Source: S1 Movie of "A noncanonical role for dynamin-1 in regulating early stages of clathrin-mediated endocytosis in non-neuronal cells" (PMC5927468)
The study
The authors put fluorescent tags on the endogenous dynamin-1 and dynamin-2 genes of human lung cancer cell lines, film clathrin-coated pits live, and ask whether the two isoforms play different roles in clathrin-mediated endocytosis in non-neuronal cells. Dynamins are GTPases best known for membrane fission.

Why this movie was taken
It is part of the basic description of dynamin-2 at coated pits in untreated H1299 cells. One dynamin-2 allele carries a C-terminal mRuby2 tag. Clathrin light chain a (CLCa), with a SNAP tag labelled with a far-red 647 dye, was added by lentivirus to mark clathrin-coated pits. Left panel: Dyn2-mRuby2; right panel: SNAP647-CLCa, apparently the same field, both in greyscale. Imaging is total internal reflection fluorescence microscopy (TIRFM; penetration depth 80 nm), so only fluorescence close to the coverslip is seen. The printed clock runs from 0 to 420 s over 211 frames, about 2 s apart. No scale bar is visible.

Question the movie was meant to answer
Where and when does endogenous dynamin-2 appear relative to clathrin-labelled structures, and how does its signal change over their lifetime?

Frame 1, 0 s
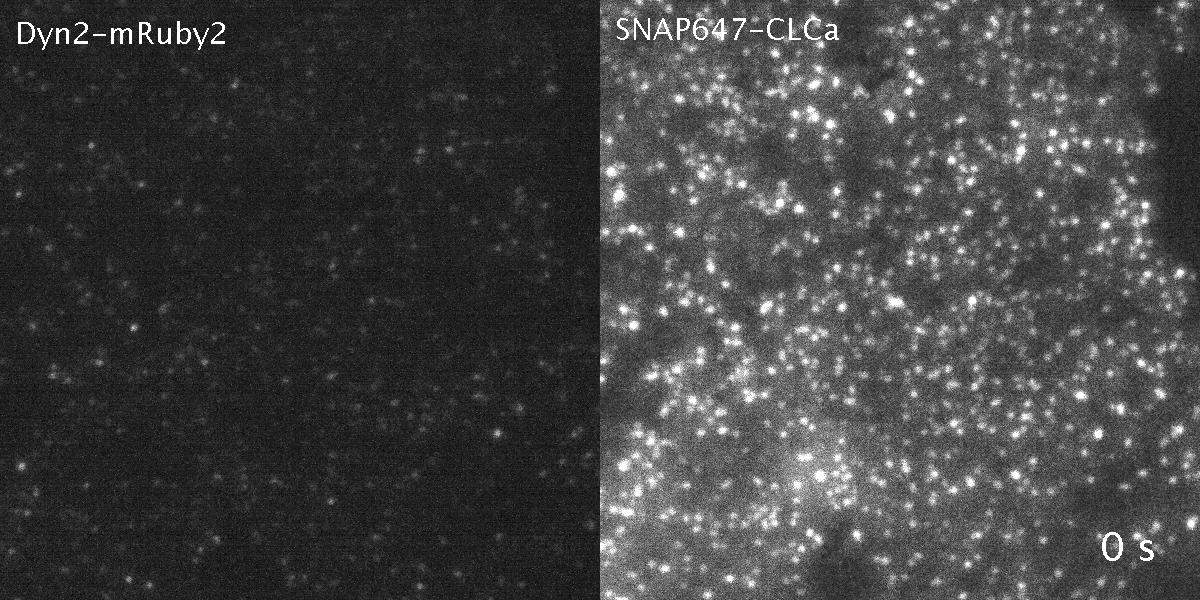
The plasma membrane on the underside of this H1299 cell is taking up cargo through clathrin-coated pits, which a single frame catches at many different ages. Adaptors such as AP2 recruit clathrin triskelia to the inner membrane face, and the lattice grows and curves around cargo receptors. Dynamin-2, a GTPase, assembles around the narrowing neck and uses GTP hydrolysis to help cut the vesicle free. In other cells dynamin flickers at low level on growing coats and then peaks 2–4 s before scission [PMC3323523], so the experiment asks when and where endogenous dynamin-2 joins.

At the start, CLCa marks more than 500 puncta of uneven brightness, as expected for pits carrying different amounts of clathrin; the larger, irregular ones are probably neighbouring pits or flat clathrin plaques. The haze between them is probably unassembled clathrin near the membrane, and the dark margin is probably beyond the cell edge or membrane lifted out of the evanescent field. Dyn2-mRuby2 is much dimmer, but it is not scattered: almost nine in ten of its brighter spots sit on a clathrin punctum, against about 7% expected by chance, and roughly 60% of the clear coats carry more than the clathrin-free membrane does. Low dynamin-2 is therefore already common on coats, with a few holding much more, and untagged dynamin-2 from the other alleles is invisible. One frame cannot tell early pits from stalled ones.

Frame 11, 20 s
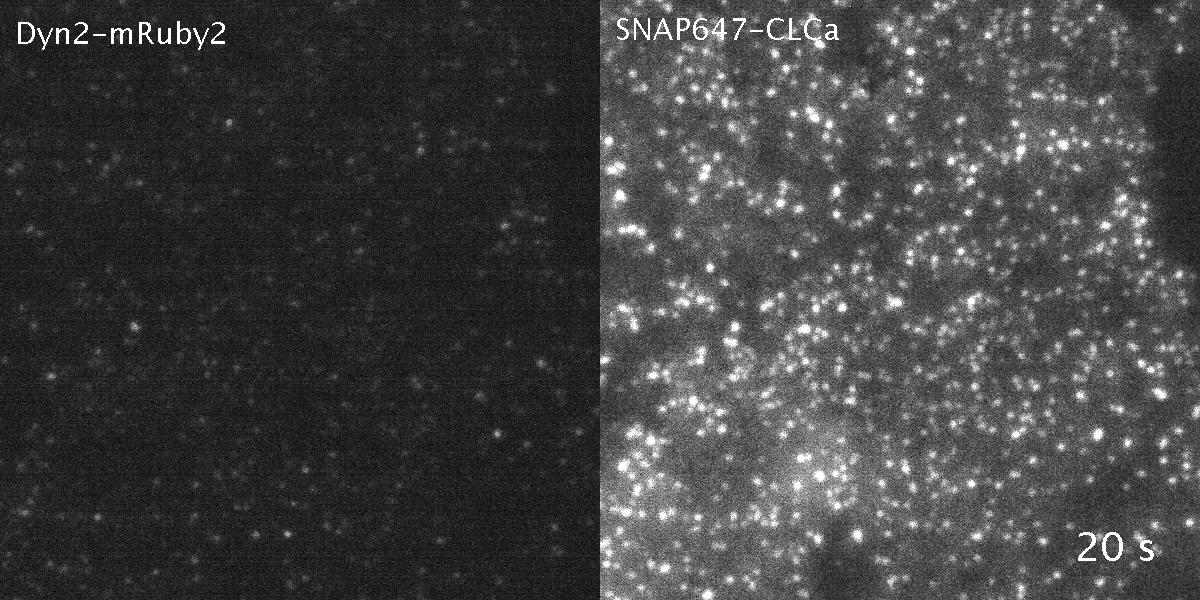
Dynamin-2 keeps labelling many of the same coats while its amount there flickers. Over 20 s about 85% of the CLCa puncta keep at least half their signal, including clusters and arcs of neighbouring puncta, so most of these coats last longer than the interval. A minority remodel: some puncta brighten, probably as they add triskelia, while others fade over several frames, which could mean internalisation and uncoating, coat disassembly without uptake, or a coat moving deeper into the evanescent field.

The brighter Dyn2-mRuby2 spots look as if they have been replaced, but over half of the sites bright at 0 s are still marked at 20 s, against about 6% by chance. Most of the drop-out happens between one frame and the next, with little further loss over the following seconds. That fits small numbers of dynamin-2 molecules exchanging on coats that stay competent to bind them, plus noise in a dim signal; a spot missing from one frame is not evidence that dynamin-2 has left.

A first candidate for the classical ending comes early: one of two touching puncta in the lower field carries bright dynamin-2 at 0 s and weaker signal at 2 s, and its clathrin is lost between 4 and 8 s. Scission and uncoating would fit, though uptake is not reported here.

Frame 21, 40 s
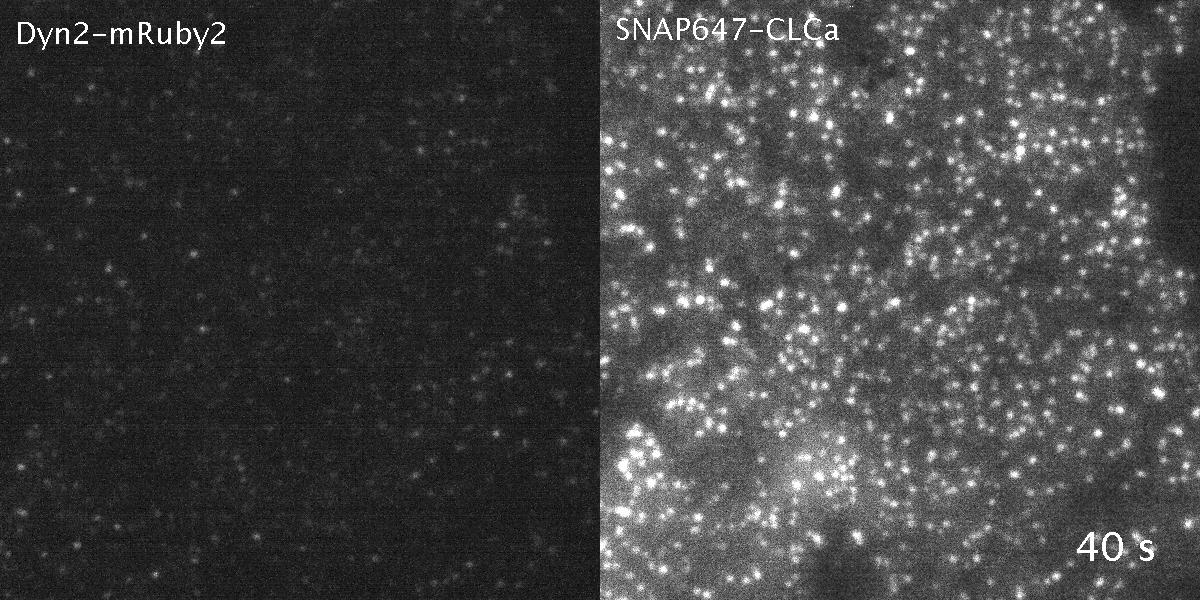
Coats now end in the order expected for scission, dynamin-2 first and clathrin loss within seconds, while the cell keeps making others. The brightest Dyn2-mRuby2 burst at 20 s lasts about one frame on an isolated coat near the bottom of the field; its CLCa falls by more than half by 24 s and only a weak residue stays to 40 s. A second coat in the lower field is steady until dynamin-2 flares at 32–34 s, and its clathrin is gone by 36–38 s. So abrupt a loss favours pinching off and uncoating over slow disassembly, although uptake itself is not reported here. The residue at the first site could be a neighbouring small coat or clathrin left behind.

Elsewhere clathrin mostly persists. A new CLCa punctum becomes clear by about 30 s beside an older one, which meanwhile brightens, lengthens and then dims, and by 40 s Dyn2-mRuby2 marks both. Dynamin-2 can therefore be on a coat within roughly 10 s of its becoming clear, consistent with recruitment before the neck is ready to cut. A bright coat above the sparse, pit-poor band shows the other outcome, with a dynamin-2 flare at 20 s and no change in its clathrin. Several sites, including the clathrin cluster near the dark margin, carry dynamin-2 through most of the interval.

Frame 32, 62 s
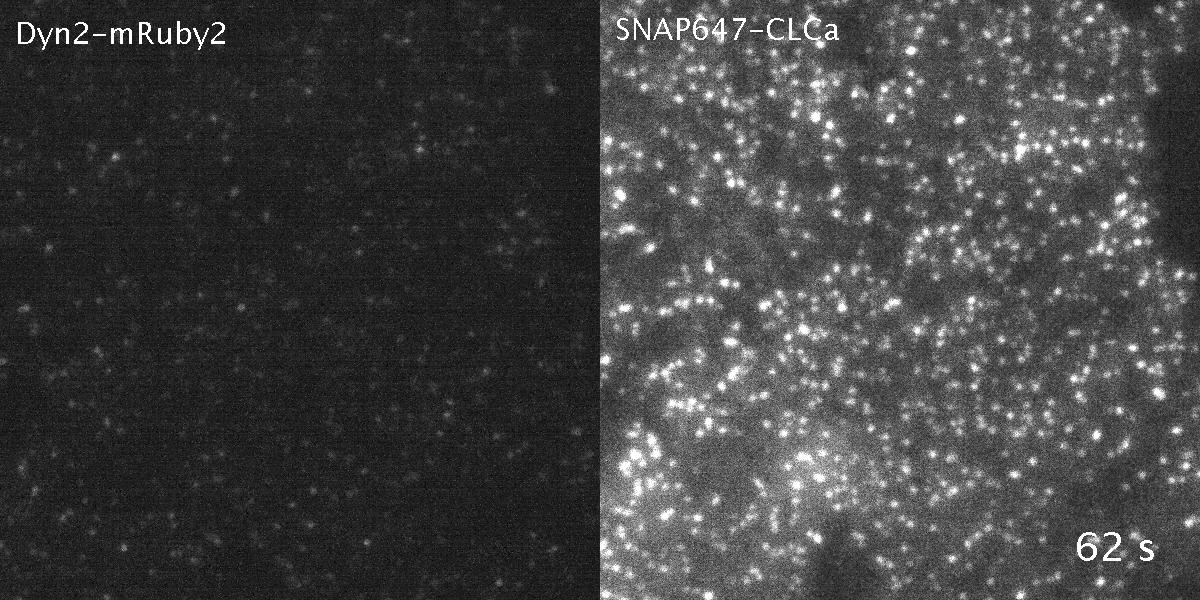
Dynamin-2 bursts again end differently from coat to coat. One of the brighter Dyn2-mRuby2 spots at 40 s sits on an isolated clathrin punctum within the sparse band. Its dynamin-2 drops within about 4 s, and its CLCa then falls over many seconds to about half by 60 s, but a clear coat remains. Loss of one of two unresolved pits, scission that left part of the coat behind, or partial disassembly could explain this. A sharper ending comes in the mid-field, where a steady coat gains dynamin-2 at 56–58 s and loses its clathrin to background by 62 s, the order expected for scission and uncoating.

Nearby, a younger or enlarging coat moves the other way: its CLCa brightens steadily from a faint punctum, probably by adding triskelia, and by 62 s it carries dynamin-2. Elsewhere an intense dynamin-2 burst builds at 56 s, peaks at 58 s and is gone by 60 s, so such bursts can last only seconds; the coat beneath is about a quarter dimmer afterwards but survives, as it would after scission at only part of a site. Other long-lived coats carry dynamin-2 at 62 s without dimming, which supports dynamin-2 being on pits at several stages.

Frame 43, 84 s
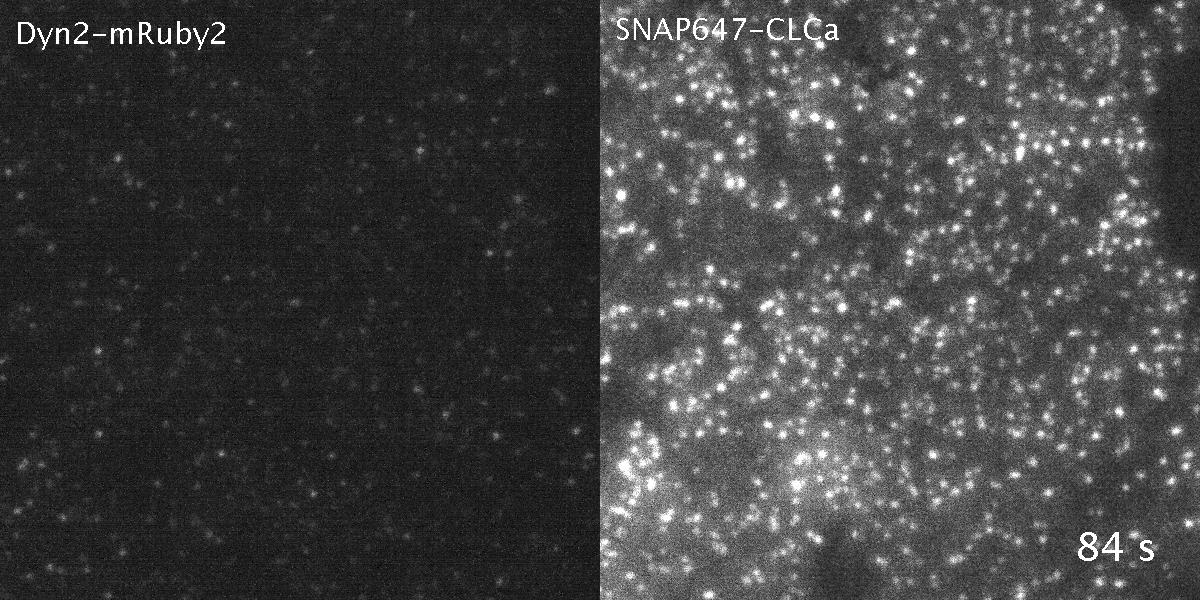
Two coats end within seconds of a dynamin-2 burst, while other coats keep both proteins. Near the lower left, an isolated coat gains Dyn2-mRuby2 over several seconds to a sharp peak at about 60 s; its CLCa drops from about 64 s and is gone by 66 s. Near the top, a bright coat that dims between about 68 and 74 s does so just after its dynamin-2 climbs to a peak at 68 s, leaving about a third of its clathrin. Both fit scission and uncoating, with the residue at the second probably belonging to a neighbour or a part of the coat left behind.

One isolated, bright clathrin coat carries clear Dyn2-mRuby2 at 62 s and less by 84 s, with its CLCa almost unchanged, which fits exchange, an abortive attempt or scission that spared most of the coat. The coat at the inner end of the straight row of pits near the dark margin carries dynamin-2 in nearly every frame of the interval at fluctuating strength, while its clathrin stays bright. Continuous exchange, or successive pits at one unresolved hotspot, could explain this.

Coat assembly continues too. A new CLCa punctum grows over about 10 s beside an established bright coat, and faint dynamin-2 appears to mark it by 84 s.

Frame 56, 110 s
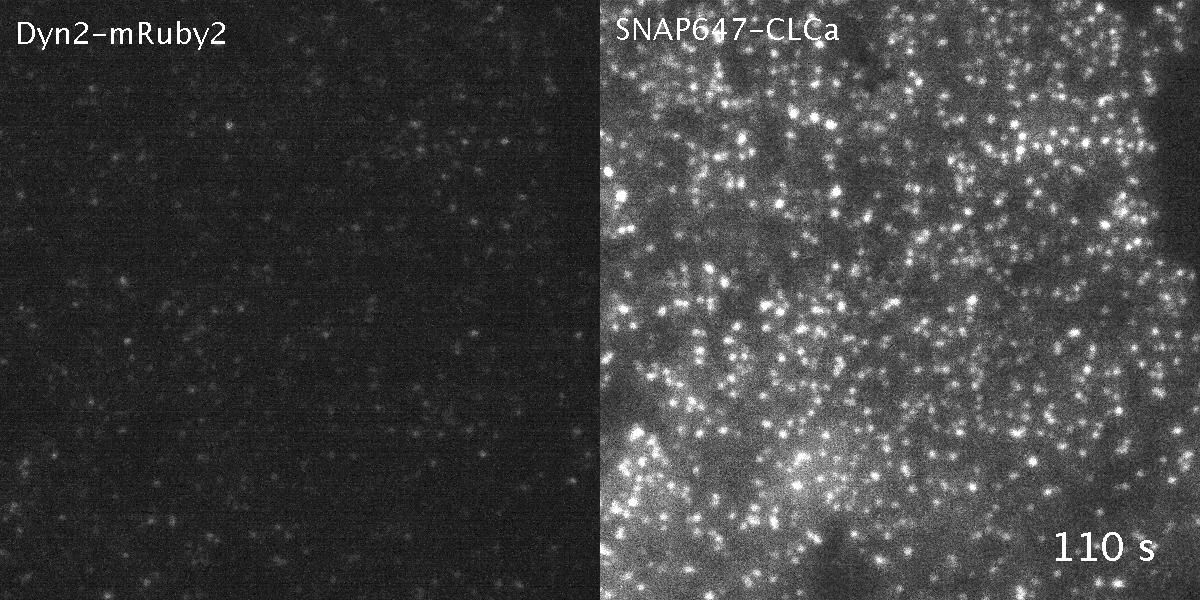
Dynamin-2 is present on coats that are still loading clathrin, as well as on coats near their end. Below the left part of the sparse, pit-poor band, one coat already visible at 84 s gains about 40% more CLCa by about 106 s, probably by adding triskelia, and carries weak, intermittent Dyn2-mRuby2 from about 88 s onward. The coat is still bright at 110 s, so its outcome is still to come.

Two other coats are going the opposite way. An isolated coat with faint dynamin-2 at 84 s holds its clathrin until about 92 s, dims by 96 s and is lost by 102 s. One of a close bright pair, marked by dynamin-2 from 84 to 94 s, loses about half of its clathrin between 98 and 110 s. Both fit scission then uncoating, though disassembly without uptake remains possible.

Elsewhere, a large bright coat has dynamin-2 at both ends without shrinking, and several pits along the straight row carry it at 110 s. Such persistent sites could be plaques or repeatedly used hotspots.

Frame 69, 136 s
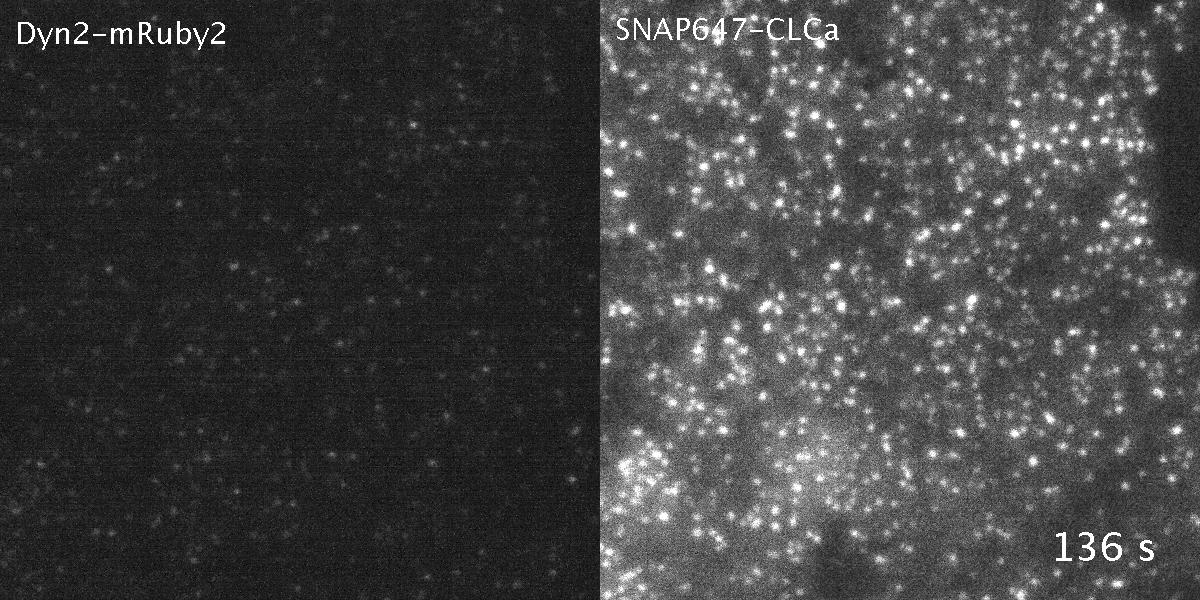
The cell now supplies the outcome of the coat below the pit-poor band that had loaded clathrin by 110 s. Its CLCa stays strong to about 120 s, falls steeply at 122–126 s and then holds at about half. Its dynamin-2 stays weak, with no large terminal burst. Growth with low dynamin-2, then abrupt clathrin loss, fits scission and uncoating with few tagged molecules, although the residual clathrin leaves partial disassembly or a second small coat possible. Neighbouring bright coats survive, so adjacent pits run on separate schedules.

Farther along the band's lower edge, another coat grows from a moderate CLCa punctum at about 104–110 s to a bright one by about 120–124 s, and dynamin-2 marks it clearly at 134–136 s, while clathrin remains high.

Along the straight row, dynamin-2 rises and falls from frame to frame through the whole interval while the clathrin persists. The row is especially bright at 118, 122 and 138 s, but it never empties, so this looks like independent exchange at several long-lived coats and not one coordinated visit. Its inner end carries dynamin-2 at fluctuating strength throughout.

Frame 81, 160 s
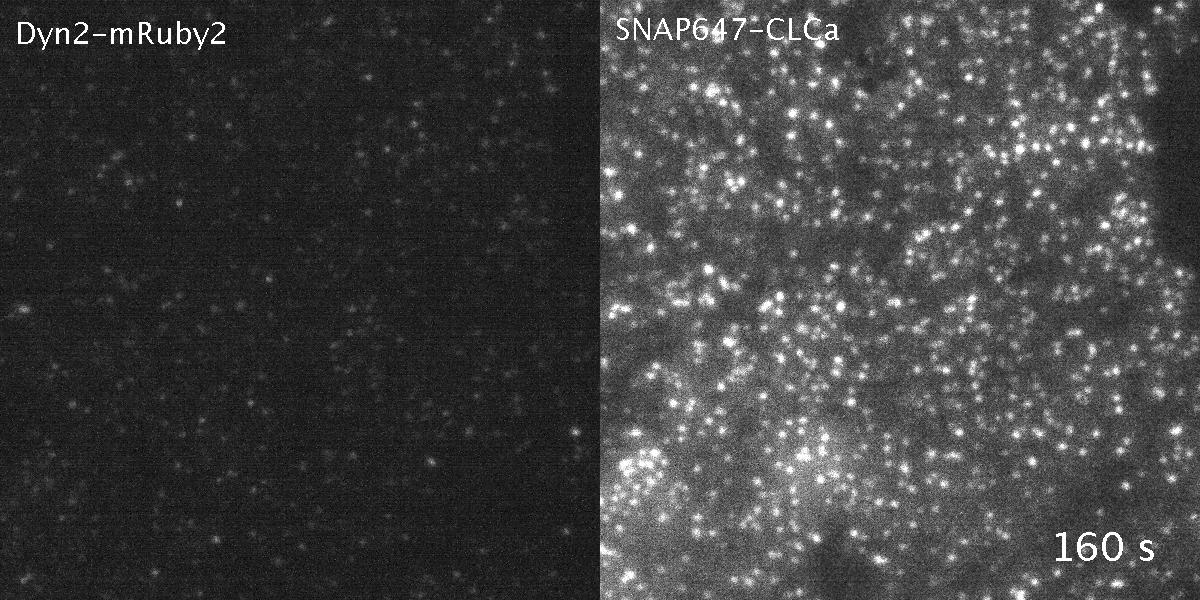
Coats continue on their own schedules while dynamin-2 stays at other sites. The coat along the band's lower edge that carried dynamin-2 at 134–136 s keeps strong CLCa for another 10 s or so, falls to roughly 60% at about 150–154 s, then partly recovers, so a clear coat is still there at 160 s. The bright dynamin-2 is lost about 12 s before that fall, leaving only faint signal. Internalisation of one pit at a shared site, or a coat that shed and regained triskelia, fits better than complete uptake. A small isolated coat above the band, faintly marked at 136 s, fades to a weak residue over a similar period; scission and uncoating fit, as does disassembly.

An equally bright coat on the lower edge, marked at 136 s, loses most of its Dyn2-mRuby2 without losing clathrin, so a visit alone does not predict the outcome.

Dynamin-2 can also stay: an isolated coat in the lower field carries a clear signal from 152 to 160 s while its clathrin remains. Above the band, a pair of coats appears to gain a third punctum at 160 s, with dynamin-2 over the group, which could be new assembly or rearrangement.

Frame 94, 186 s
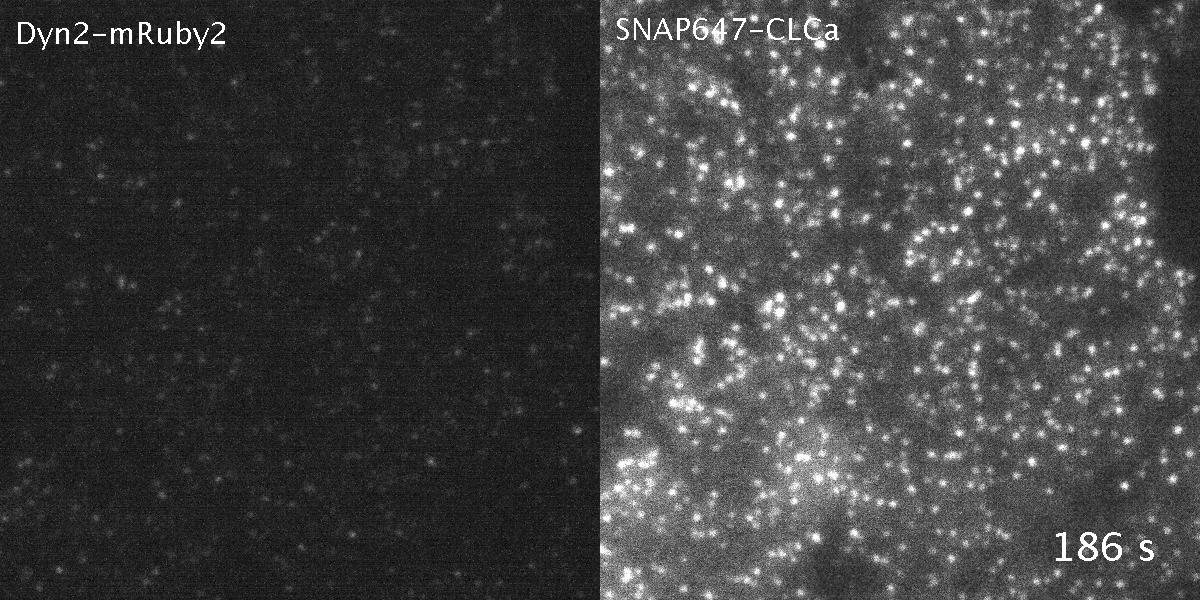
Dynamin-2 again precedes the loss of one coat while staying at others, so its presence alone does not set how soon a pit finishes. An isolated coat right of the crowded left-central pits carries Dyn2-mRuby2 at 160 s, keeps bright CLCa to about 164 s, then dims and leaves only weak clathrin from about 172 s. Scission and uncoating fit, as does partial disassembly. In contrast, the lower-field coat marked at 160 s still has both proteins at 186 s, as does another nearer the right side, probably through molecular exchange or repeated recruitment at a long-lived coat.

Clathrin also reorganises locally: the dense lower-left cluster loses several puncta, while a patch above it brightens from about 178 s, through coat growth or new neighbouring pits.

By 186 s, dynamin-2 marks parts of the arc below the straight row and several coats along that row, with clathrin still present. Their outcomes remain open.

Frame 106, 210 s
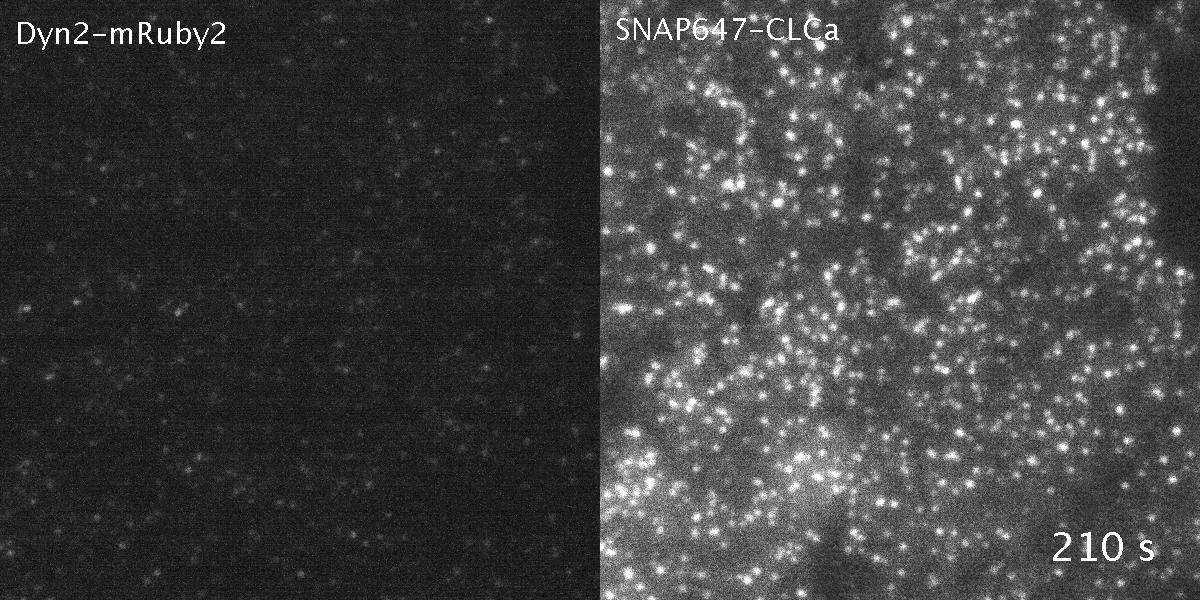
Dynamin-2 is acting on coats at opposite stages. The compact group of bright coats below the left end of the sparse band carries Dyn2-mRuby2 at 186 s. One of its members keeps strong CLCa to about 202 s and is largely gone by 208 s, without a clear dynamin-2 burst of its own, while the others keep their clathrin and a bright dynamin-2 signal builds on one of them at 208–210 s. Scission at one member while its neighbours keep recruiting would fit, but the coats are too close to assign dynamin-2 with confidence.

Just above the band, one coat brightens in clathrin and carries strong dynamin-2 at 206 s, then mostly loses it by 210 s with the coat still bright. Toward the left, another strengthening coat has dynamin-2 at 210 s. Both long-lived lower-field coats show less dynamin-2 than before but keep their clathrin, so the lingering signal there fluctuates.

Above the band, a curved row of CLCa puncta that was already present is joined at about 208–210 s by a thin, continuous clathrin-bearing thread. That is too fast for several coats to assemble independently; a tubular endosomal carrier, or a membrane fold, moving into the evanescent field along the row is a possible explanation.

